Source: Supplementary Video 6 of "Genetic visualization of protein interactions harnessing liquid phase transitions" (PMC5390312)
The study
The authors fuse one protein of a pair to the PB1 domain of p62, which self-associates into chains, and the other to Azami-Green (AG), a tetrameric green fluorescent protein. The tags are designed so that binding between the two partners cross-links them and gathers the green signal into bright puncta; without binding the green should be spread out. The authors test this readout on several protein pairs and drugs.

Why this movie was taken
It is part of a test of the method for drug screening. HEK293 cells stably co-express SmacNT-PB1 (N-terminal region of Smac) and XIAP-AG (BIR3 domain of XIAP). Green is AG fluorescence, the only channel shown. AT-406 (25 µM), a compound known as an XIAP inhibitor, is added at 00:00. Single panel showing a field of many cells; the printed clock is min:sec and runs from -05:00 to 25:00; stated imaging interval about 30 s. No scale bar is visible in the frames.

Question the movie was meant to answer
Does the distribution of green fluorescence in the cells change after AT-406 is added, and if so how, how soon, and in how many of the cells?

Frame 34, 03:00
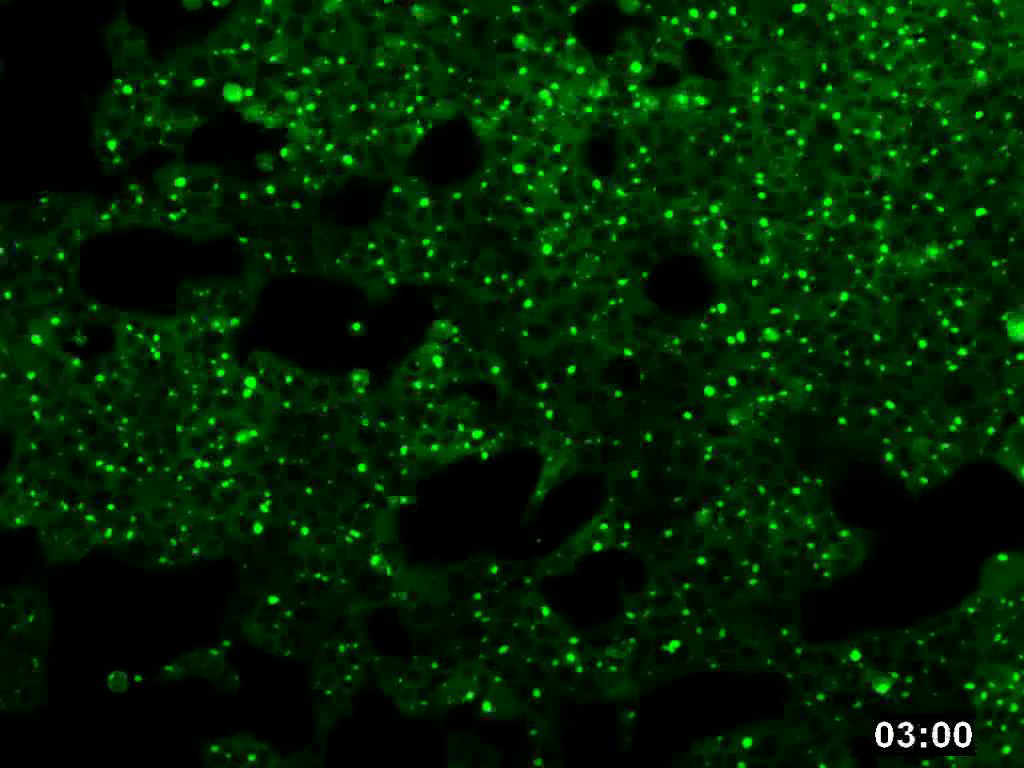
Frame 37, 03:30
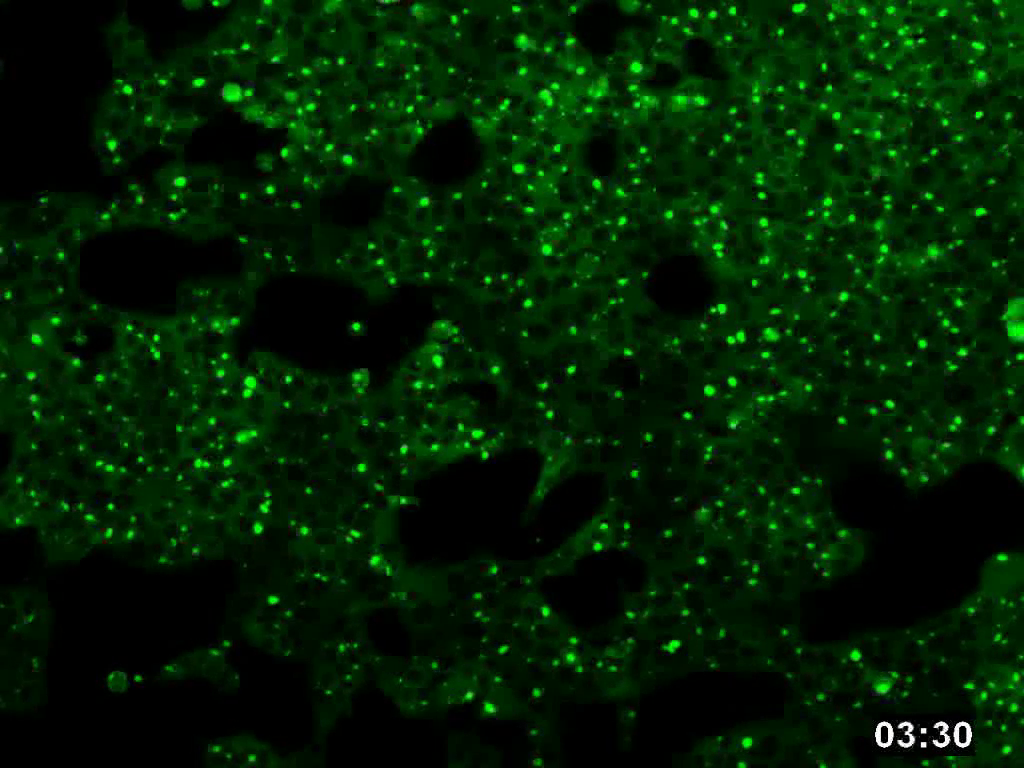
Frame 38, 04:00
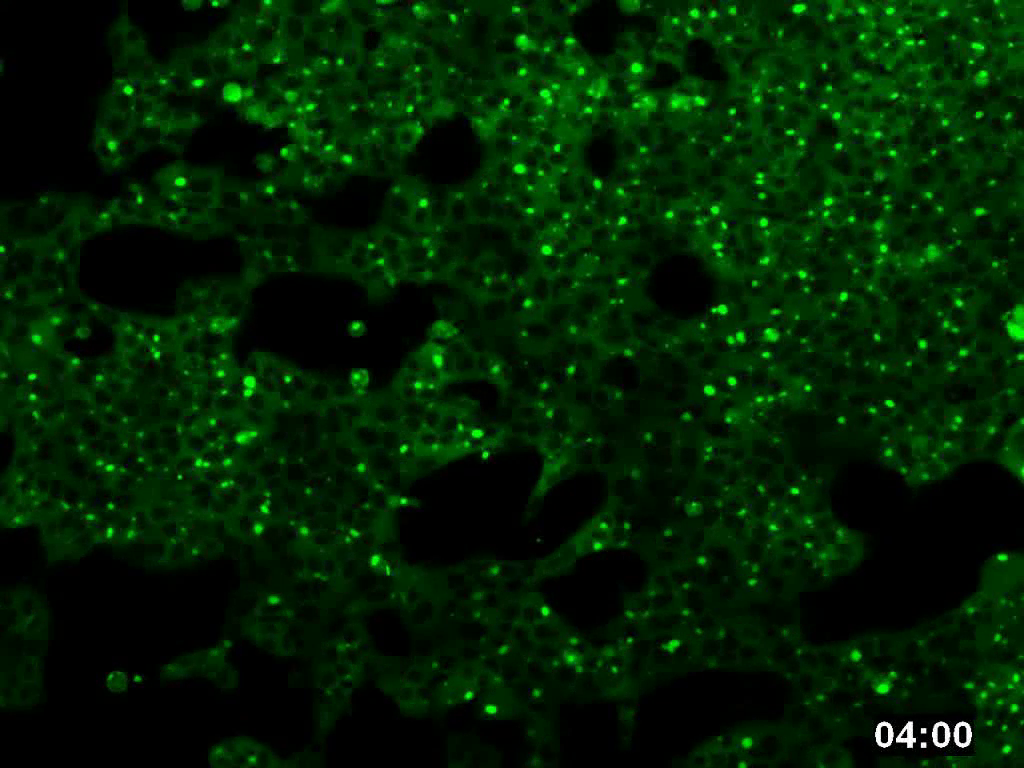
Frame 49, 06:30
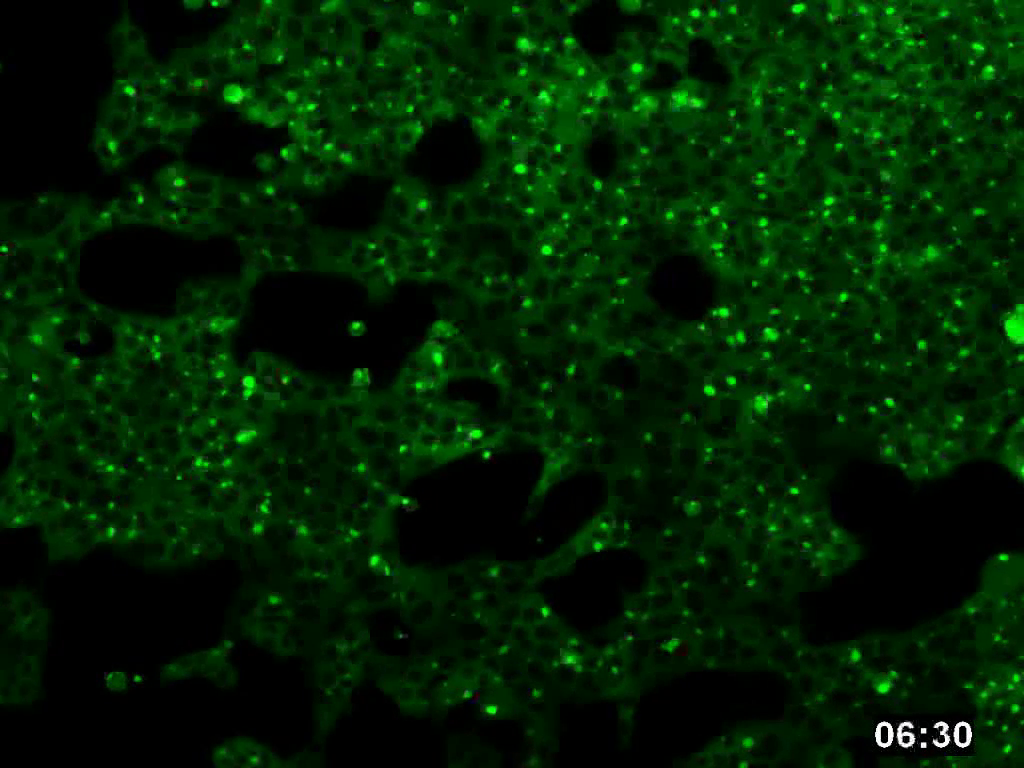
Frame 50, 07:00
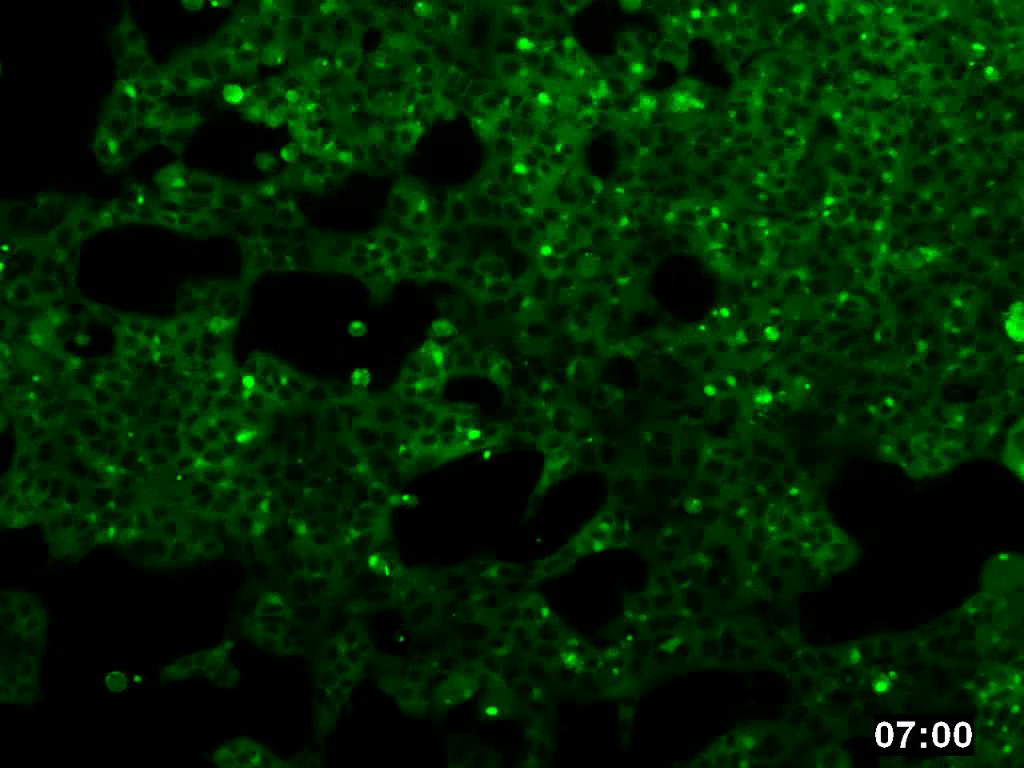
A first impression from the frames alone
A dense part of the layer lags by minutes, then catches up completely. At 04:00 (frame 38) the dense part keeps most AG puncta, while the left part keeps about half. By 07:00 (frame 50) puncta of equal size survive equally in both. The notes matched punctum size, so assembly size alone does not explain the lag. Established: a multivalent network dissolves when the competitor fills enough BIR3 grooves. Inference: the lag reflects how many BIR3 sites per unit of medium the drug must fill (local depletion in a packed layer), slow mixing, or a higher SmacNT-PB1 level. If packing sets the lag, the assay would read drug delivery as well as binding. Compression refreshes near 04:00 and 07:00 limit the timing to coarse steps.

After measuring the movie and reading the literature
Dots in a bright, dense region dissolve slightly later
When a drug that breaks a protein pair apart is added, the bright dots in one dense, bright part of a cell layer vanish roughly half a minute to a minute later than elsewhere; stronger green signal goes with the delay, but the movie cannot tell whether reporter level, layer thickness or slow drug arrival causes it.

What cannot be tested comes first. The movie shows one green channel in one field, without a second run of this assay, so reporter level per cell, SmacNT-PB1, layer thickness and drug delivery cannot be separated.

AT-406 competes with the Smac peptide for the BIR3 groove of XIAP, so the green droplets should fall apart as grooves fill. The first reader saw a dense upper-right part lag 'by minutes' and then catch up completely.

A lag is there, but smaller. The file renews its picture only about every twelve frames, so I used the renewed frames. At 04:00, 201 of 251 puncta in the upper right kept more than half their peak, against 266 of 471 elsewhere; 13 of 15 upper-right blocks were above the field median, against 9 of 35 others. This was not present before drug and survives cuts for bright puncta and subtraction of the late residual. Against it, the upper-right/left contrast alone is not significant in integrated signal, and the rise of diffuse green does not show it. Set against the authors' averaged curve, the lag is about 25-65 seconds. Catch-up is incomplete: at frame 61 a small excess over the rest of the field remains (0.041, CI 0.003-0.074).

The delay goes with local green. The slope within 120-pixel blocks is positive in 40 of 50, and in 9 of 50 before drug, and green replaces the regional term when integrated signal is used. More sites per area would mean more links to break; that is inference.

Three results stop me from naming reporter level as the cause. After floor subtraction green is no longer significant, while region still is. Haze in the dark areas predicts survival better than cytosol above it, and haze is what differs most between regions, as a thicker layer or blur would give. In Video 3 two cells with equal final green dissolve at different times. Nuclear density and coverage add nothing, which weighs against simple packing, but they are crude measures. Video 9, another pair, gives a modest association at 4 of 6 time points.

The paper plots a field average (Fig. 3e), reports loss within ten minutes and shows no regional analysis in Supplementary Fig. 3. The nearest work opened, on multivalent binding with competitors, makes a dependence on site density expected. What is left as new is small: a spread of timing within one field. Timing per cell with both partners labelled, layer height measured and drug perfused would decide it.

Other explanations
1. Packing or thickness limits drug delivery or depletes drug locally: about 30% as the main cause. For: haze, the mark that differs most in UR, predicts retention; residual UR effect; gap distance (block rho 0.61; 0.036 per SD, CI 0.002-0.062). Against: nuclear density (0.002) and coverage (0.000) add nothing, but nuclei were counted crudely as dark holes; gap distance loses significance once haze is included (0.022, CI -0.005 to 0.046).

2. Slow mixing or a drug front: about 10%. Against: x and y have no effect beyond green and size (0.005 and 0.003, CIs span 0), and brightness predicts retention within 80-px blocks. A front aligned with the brightness gradient is not excluded.

3. Higher SmacNT-PB1: untestable, only AG is shown; separate retroviral vectors but one selected clone.

4. Saturation, blur, codec or residual floor: about 15% as the source of the regional lag itself. Against: it survives intensity cuts and floor subtraction. For: UR-LE is not significant in integrated signal, and blur cannot be removed.

5. Punctum size: area predicts retention (0.104 per SD), but reverses after floor subtraction (-0.036, CI -0.066 to -0.003) and hardly differs by region (25 vs 24 px), so it does not make the lag.

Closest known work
Nearest opened: PMC9523699, theory that multivalent binding rises supralinearly with receptor density and that competitors rescale it; same direction, but equilibrium on surfaces, no timing in cells. PMC8211317: monovalent ligands suppress scaffold phase separation by competition; equilibrium. PMC10282064: high target expression deepens ligand depletion; cell-surface targets. PMC6884555: p53/Mdm2/Mdm4 FLUOPPI, foci lost at 1 h and 24 h, no regional or expression-timing relation found in those passages. PMC5799161: STAT3 homoFluoppi, reversal over hours, none found either. PMC5390312 (source): average curve only. All read as passages, not in full. Left as new: only the regional spread of dissolution timing in one Fluoppi field and its association with local green; 7 searches found no such measurement.

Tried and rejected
My first reading, that local AG level sets most of the lag and packing is a bystander, is withdrawn: green loses significance after floor subtraction and haze predicts better than cytosol. Also rejected: every-frame timing (stale blocks); drift; saturation as the whole cause; amplitude matching as an explanation (UR is above LE in 4 of 4 amplitude bins); diffuse rise as an independent check (does not show the lag, steps too coarse); Video 3 as support (goes against). A check failed on a syntax error and gave nothing.

